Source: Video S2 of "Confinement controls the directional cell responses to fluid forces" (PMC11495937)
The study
The authors use collagen I-coated PDMS microchannels, 200 µm long and either moderately (20 × 10 µm) or tightly (10 × 3 µm) confining, to test how pressure-driven flow affects the migration of human cells.

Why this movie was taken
It is part of the basic description of migration before and after flow starts. HT-1080 human fibrosarcoma cells, seeded in the wide channel at the bottom, first migrated into the microchannels without flow, towards 10% serum in the wide channel at the top; the serum difference was then removed. One vertical microchannel is shown, apparently the tight type, in greyscale transmitted light with no fluorescent marker mentioned. Labels read 'Static' or 'Flow'; the arrow gives flow direction, bottom to top, so pressure is higher at the bottom. Flow is probably 640 µm/s in empty channels (160 Pa). The clock is h:min, 00:00 to 03:00, about 10 min per frame. The white bar is an unlabelled scale bar, probably 50 µm.

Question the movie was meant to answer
How does a cell in a channel of this size move before and after flow is turned on, and does its direction or shape change?

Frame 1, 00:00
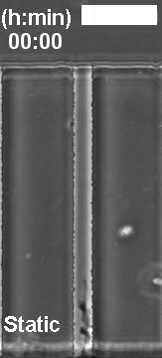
An HT-1080 fibrosarcoma cell has entered a collagen I-coated microchannel from the seeding side and is at an early stage of its climb toward serum. Its refractile dark and bright structures fill the lowest stretch of the channel, and a faint thin extension reaches about a quarter of the way up, probably the leading protrusion. The channel beyond looks empty. I cannot place the nucleus, or be sure that all of this material belongs to one cell.

In other confined cells, movement combines actin-driven protrusion at the front, integrin grip on the coated walls and myosin II contraction that helps bring up the rear; ion and water flux across the membrane can also contribute. If this is the tight channel, only 3 µm deep, the nucleus must flatten to pass, and the cell body may nearly plug the lumen.

That plugging matters for the coming test. Once the serum difference is removed and pressure is raised at the rear, a plugging cell would bear much of the pressure drop, while a looser one would let fluid leak past and feel more shear. The cell could continue downstream, stall or turn back toward the pressure source. For now there is no flow, and one frame cannot yet show speed or persistence.

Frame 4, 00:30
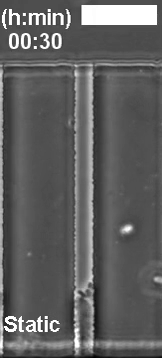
The cell goes from a narrow, partial occupant of the channel to one that spans it from wall to wall, while its front gains little net ground toward the serum. The thin extension seen at the start is no longer visible by 00:10, so if it was a leading protrusion it was a short-lived one. At 00:10 and 00:20 the cell shows as a long streak with a bright flank along one wall, and faint material begins to creep ahead on that side. By 00:30 a granular body fills the width back to the entrance, capped by several small rounded lobes roughly 40–45 µm in.

The lobes could be blebs, where myosin-driven pressure pushes membrane off the cortex, or short actin-driven protrusions; 10-minute sampling cannot separate them. The body behind is probably cytoplasm, and perhaps nucleus, being drawn in and flattened. Filling the width strengthens the plugging idea, though leakage past the cell cannot be judged, nor a second cell excluded.

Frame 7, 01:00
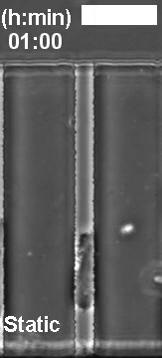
The cell completes its entry and travels up the channel as one free unit: the front advances first, then the rear catches up. By 00:40 a beaded, lobed protrusion has run up one wall, carrying the leading edge nearly 30 µm in ten minutes, while the body stays behind. The front then slows to a few micrometres per frame and broadens across the channel. A smooth, rounded rear is clear of the entrance by 00:50 and advances about 12 µm by 01:00, shortening the cell to roughly 50 µm.

This sequence fits protrusion and wall adhesion at the front, followed by actomyosin contraction and rear detachment, though neither force is visible. The lobes could still be blebs or actin-driven protrusions.

Empty channel behind the rear argues that this is a single cell, easing my earlier doubt. The body and rear span the width, but the one-sided front does not, so any seal probably lies further back. The nucleus remains unidentified.

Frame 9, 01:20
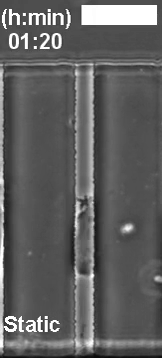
The cell has moved from stop-and-go entry to steady climbing, with front and rear now advancing together. The leading edge gains about 12 µm in each ten-minute step and the rear about 13, then 8 µm, so the cell stays near 50 µm long while travelling at roughly 70 µm/h. Such coordination suggests that protrusion and wall grip at the front are balanced by contraction and release at the rear, though osmotic water flux could contribute and would look much the same here.

The front keeps reorganising: by 01:10 the long one-sided gap has closed and irregular folds reach across the channel, but by 01:20 a shorter gap, about 10 µm long, has opened along the same wall just behind the tip. The folds look more like actin-rich ruffles than rounded blebs, but that remains a guess. The rear stays smooth and blunt, giving the cell clear polarity.

The body and rear span the width in both frames, so plugging is plausible there even when the front is loosely fitted. A faint dark fleck near the entrance at 01:20 could be debris or another cell's tip.

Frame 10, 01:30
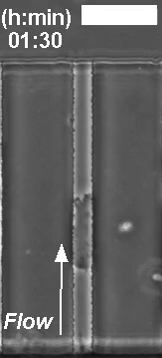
The cell stalls as the flow label appears: its leading edge stays essentially in place after gaining about 12 µm in each of the two previous steps, while the rear creeps on by only 3–4 µm. The cell therefore shortens slightly, as expected if contraction and rear release briefly outlast protrusion. Its polarity has not reversed: the rear is still smooth and blunt. The front's deep folds have given way to a shallower, notched edge, perhaps because ruffles are collapsing, although this frame's lower contrast would also soften fine folds.

Pressure from behind has not swept the cell downstream. If it seals a tight channel, 160 Pa over 30 µm² is only about 5 nN, which wall adhesion and friction could plausibly resist. The pause could reflect pressure sensing, but the loss of the serum difference, an ordinary pause or handling could explain it too; the dimmed, slightly shifted view suggests the device had just been handled. One frame cannot separate these.

The fleck near the entrance is gone, making a second cell entering there less likely.

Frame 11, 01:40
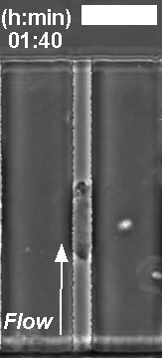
The cell resumes moving downstream, so the stall at 01:30 was brief. Relative to the channel, its front gains about 7 µm and its rear about 5–6 µm, keeping it near 50 µm long. That is slower than the climb just before flow, and far slower than empty-channel flow, so wall grip and friction are still holding the cell against being swept along. One small step does not yet show whether the cell will keep climbing under pressure.

Both ends are changing shape. The notched front that met both walls has become a dark, folded, rounded cap with a gap along one wall, which is new. The rear, flat at 01:30, now bulges toward the pressure source with its corners off the walls, but it was just as rounded at 01:10 without flow. Higher cortical actomyosin tension with less wall adhesion could round the front this way, perhaps through pressure-sensitive calcium entry; ordinary ruffling, and the rear's usual retraction cycle, are at least as likely. Only the mid-body still appears to span the width, so any seal probably lies there.

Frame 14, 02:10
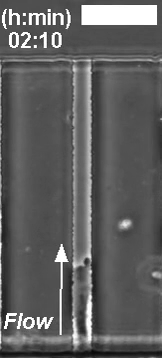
The cell reverses polarity and heads upstream, toward the higher pressure. Its former rear becomes the new leading end. By 01:50 this end has pushed about 23 µm toward the entrance as a thin process with a widened tip, while the old front slips back only about 3 µm. Between 01:50 and 02:00 the process nears the entrance while the old front retracts about 15 µm, so both ends move together and the cell stretches past 80 µm. The old front then retracts over 30 µm more by 02:10, leaving a small round knob that may be a bleb or retraction remnant.

This order suggests actin-driven protrusion and wall grip at the new front, followed by contraction and release at the old one. Flow would push the other way, so this is active movement. Pressure sensing could drive it, but loss of the serum difference remains an alternative; the stall at 01:30 may have been its first sign.

Neighbouring cells, traceable only by the wall shading they cast, disagree: one falls back about 45 µm between 01:40 and 02:10, while the other's shading continues downstream.

The process leaves gaps along both walls, so any seal lies in the wider body.

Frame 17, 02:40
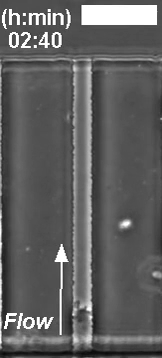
The cell continues upstream against the flow and is now leaving the channel by the end it entered, its trailing edge slowing as it nears the entrance. That edge retracts about 20 µm by 02:20, 8 µm by 02:30 and only 2–3 µm by 02:40, leaving roughly 25 µm of cell in the channel. Since just over 50 µm of the cell lay inside at 02:10, with its leading end already at the mouth, either its front has spread into the wide channel, where I cannot follow it, or the cell has compacted.

The thin process and its wall gaps have given way by 02:20 to a granular, wall-spanning body, so a seal is again plausible. The trailing edge carries small dark knobs and lobes that change every frame, probably blebs or retraction remnants shaped by contraction.

The slowing could reflect a bulky nucleus at the exit, weaker pull from the front, or a pause. Sustained upstream travel fits pressure guidance, but without a no-flow control in this channel size the lost serum difference remains possible.

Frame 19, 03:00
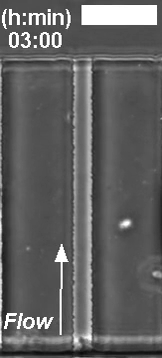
The cell has almost completely backed out of the channel toward the higher pressure, speeding up after the slowdown at 02:40. Its trailing edge retracts about 5–7 µm by 02:50, then about 15 µm by 03:00, leaving only a small, lobed, refractile remnant at the mouth. The small knobs are gone by 02:50, probably resorbed or pulled in, leaving a ragged but wall-spanning edge.

Slow and then fast retraction fits contraction building against wall grip until the rear lets go, or a bulky nucleus clearing the exit; neither is visible. The earlier slowing was therefore temporary. The remnant could be the last of the tail or a lingering attachment.

Overall, the cell climbed at roughly 70 µm/h without flow; within 90 minutes of the label change it paused, briefly continued, reversed its polarity and left against the flow. This fits pressure-guided migration, but one fully visible cell without a no-flow control cannot exclude loss of the serum difference, and the mixed behaviour in the neighbouring channels suggests that reversal is not automatic.

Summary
An HT-1080 cell moves through this collagen-coated channel by coordinating extension at one end with retraction at the other. This probably relies on actin, wall adhesion and myosin contraction, none of which is visible here, and water flux could also contribute. Without flow, the cell entered by 00:30 with little net advance. A lobed protrusion then led up one wall, and the rear came free of the entrance by 00:50. From 01:00 to 01:20 the cell climbed steadily at about 70 µm/h, roughly 50 µm long. The front stalled when the flow label appeared at 01:30, then the cell advanced slightly downstream by 01:40 as its front rounded into a cap. By 01:50 its former rear had extended a process toward the higher pressure. By 02:00 the cell was stretched past 80 µm although the old front had begun retracting, and that front then withdrew more than 30 µm by 02:10. Slowing by 02:40, then speeding up, the cell left only a small remnant at the entrance by 03:00.

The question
Before flow the cell moves persistently toward the serum side (00:40–01:20). After flow starts it pauses (01:30), edges downstream (01:40), reverses (01:50–02:10) and leaves upstream (02:20–03:00). Its trailing edge covered about 100 µm from 01:50 to 03:00, roughly 85 µm/h, so withdrawal was not slower than the climb, although shortening of the stretched cell contributes. Its shape changes too: a compact, wall-spanning cell stretches with a thin upstream process, then shortens into a plug.

The movie clearly answers direction and shape for this cell, but only partly answers the general question. In the study's companion movie of a channel about twice as wide, an elongated cell that does not fill the lumen keeps going downstream after the flow label and leaves at the far end by 02:40. If serum was equalised there too, its loss alone need not cause reversal, and tight fit may matter. That is one cell against one, and neither movie has serum removal without flow.

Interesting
1. The new front extended about 23 µm while the old front had slipped back only 3 µm. Two competing ends may therefore coexist before one collapses, and retraction need not start the reversal. The study's simulation movie shows a similar order: actin becomes enriched at both ends, then shifts upstream, and myosin moves to the new rear only later. By contrast, in confined MDA-MB-231 cells, activating RhoA at the front is enough to trigger reversal (PMC9576788). I am confident in the order, given 10-minute sampling, but not in the mechanism. Faster imaging of F-actin, myosin II and RhoA would test it.

2. Neighbouring cells did not all reverse. Judged by wall shading, which follows the fully visible cell well, one neighbour climbed, fell back about 45 µm between 01:40 and 02:10 and then held its place, while the other's shading kept moving downstream until about 02:30. The responses may differ because some cells seal their channel less well or commit later. Confidence is moderate for the directions and low for the reason; many channels imaged with and without flow would settle it.

3. The upstream process left gaps along both walls while the wider body probably sealed the lumen. The advancing tip may then sense upstream pressure while the body bears most of the drop. In cells within 3D matrix, higher pressure on the upstream side is thought to recruit adhesion and actin there and favour upstream movement (PMC10995429). The gaps are fairly clear in the image plane; sealing is a guess. Fluorescent dextran or beads and 3D membrane imaging would show leakage.

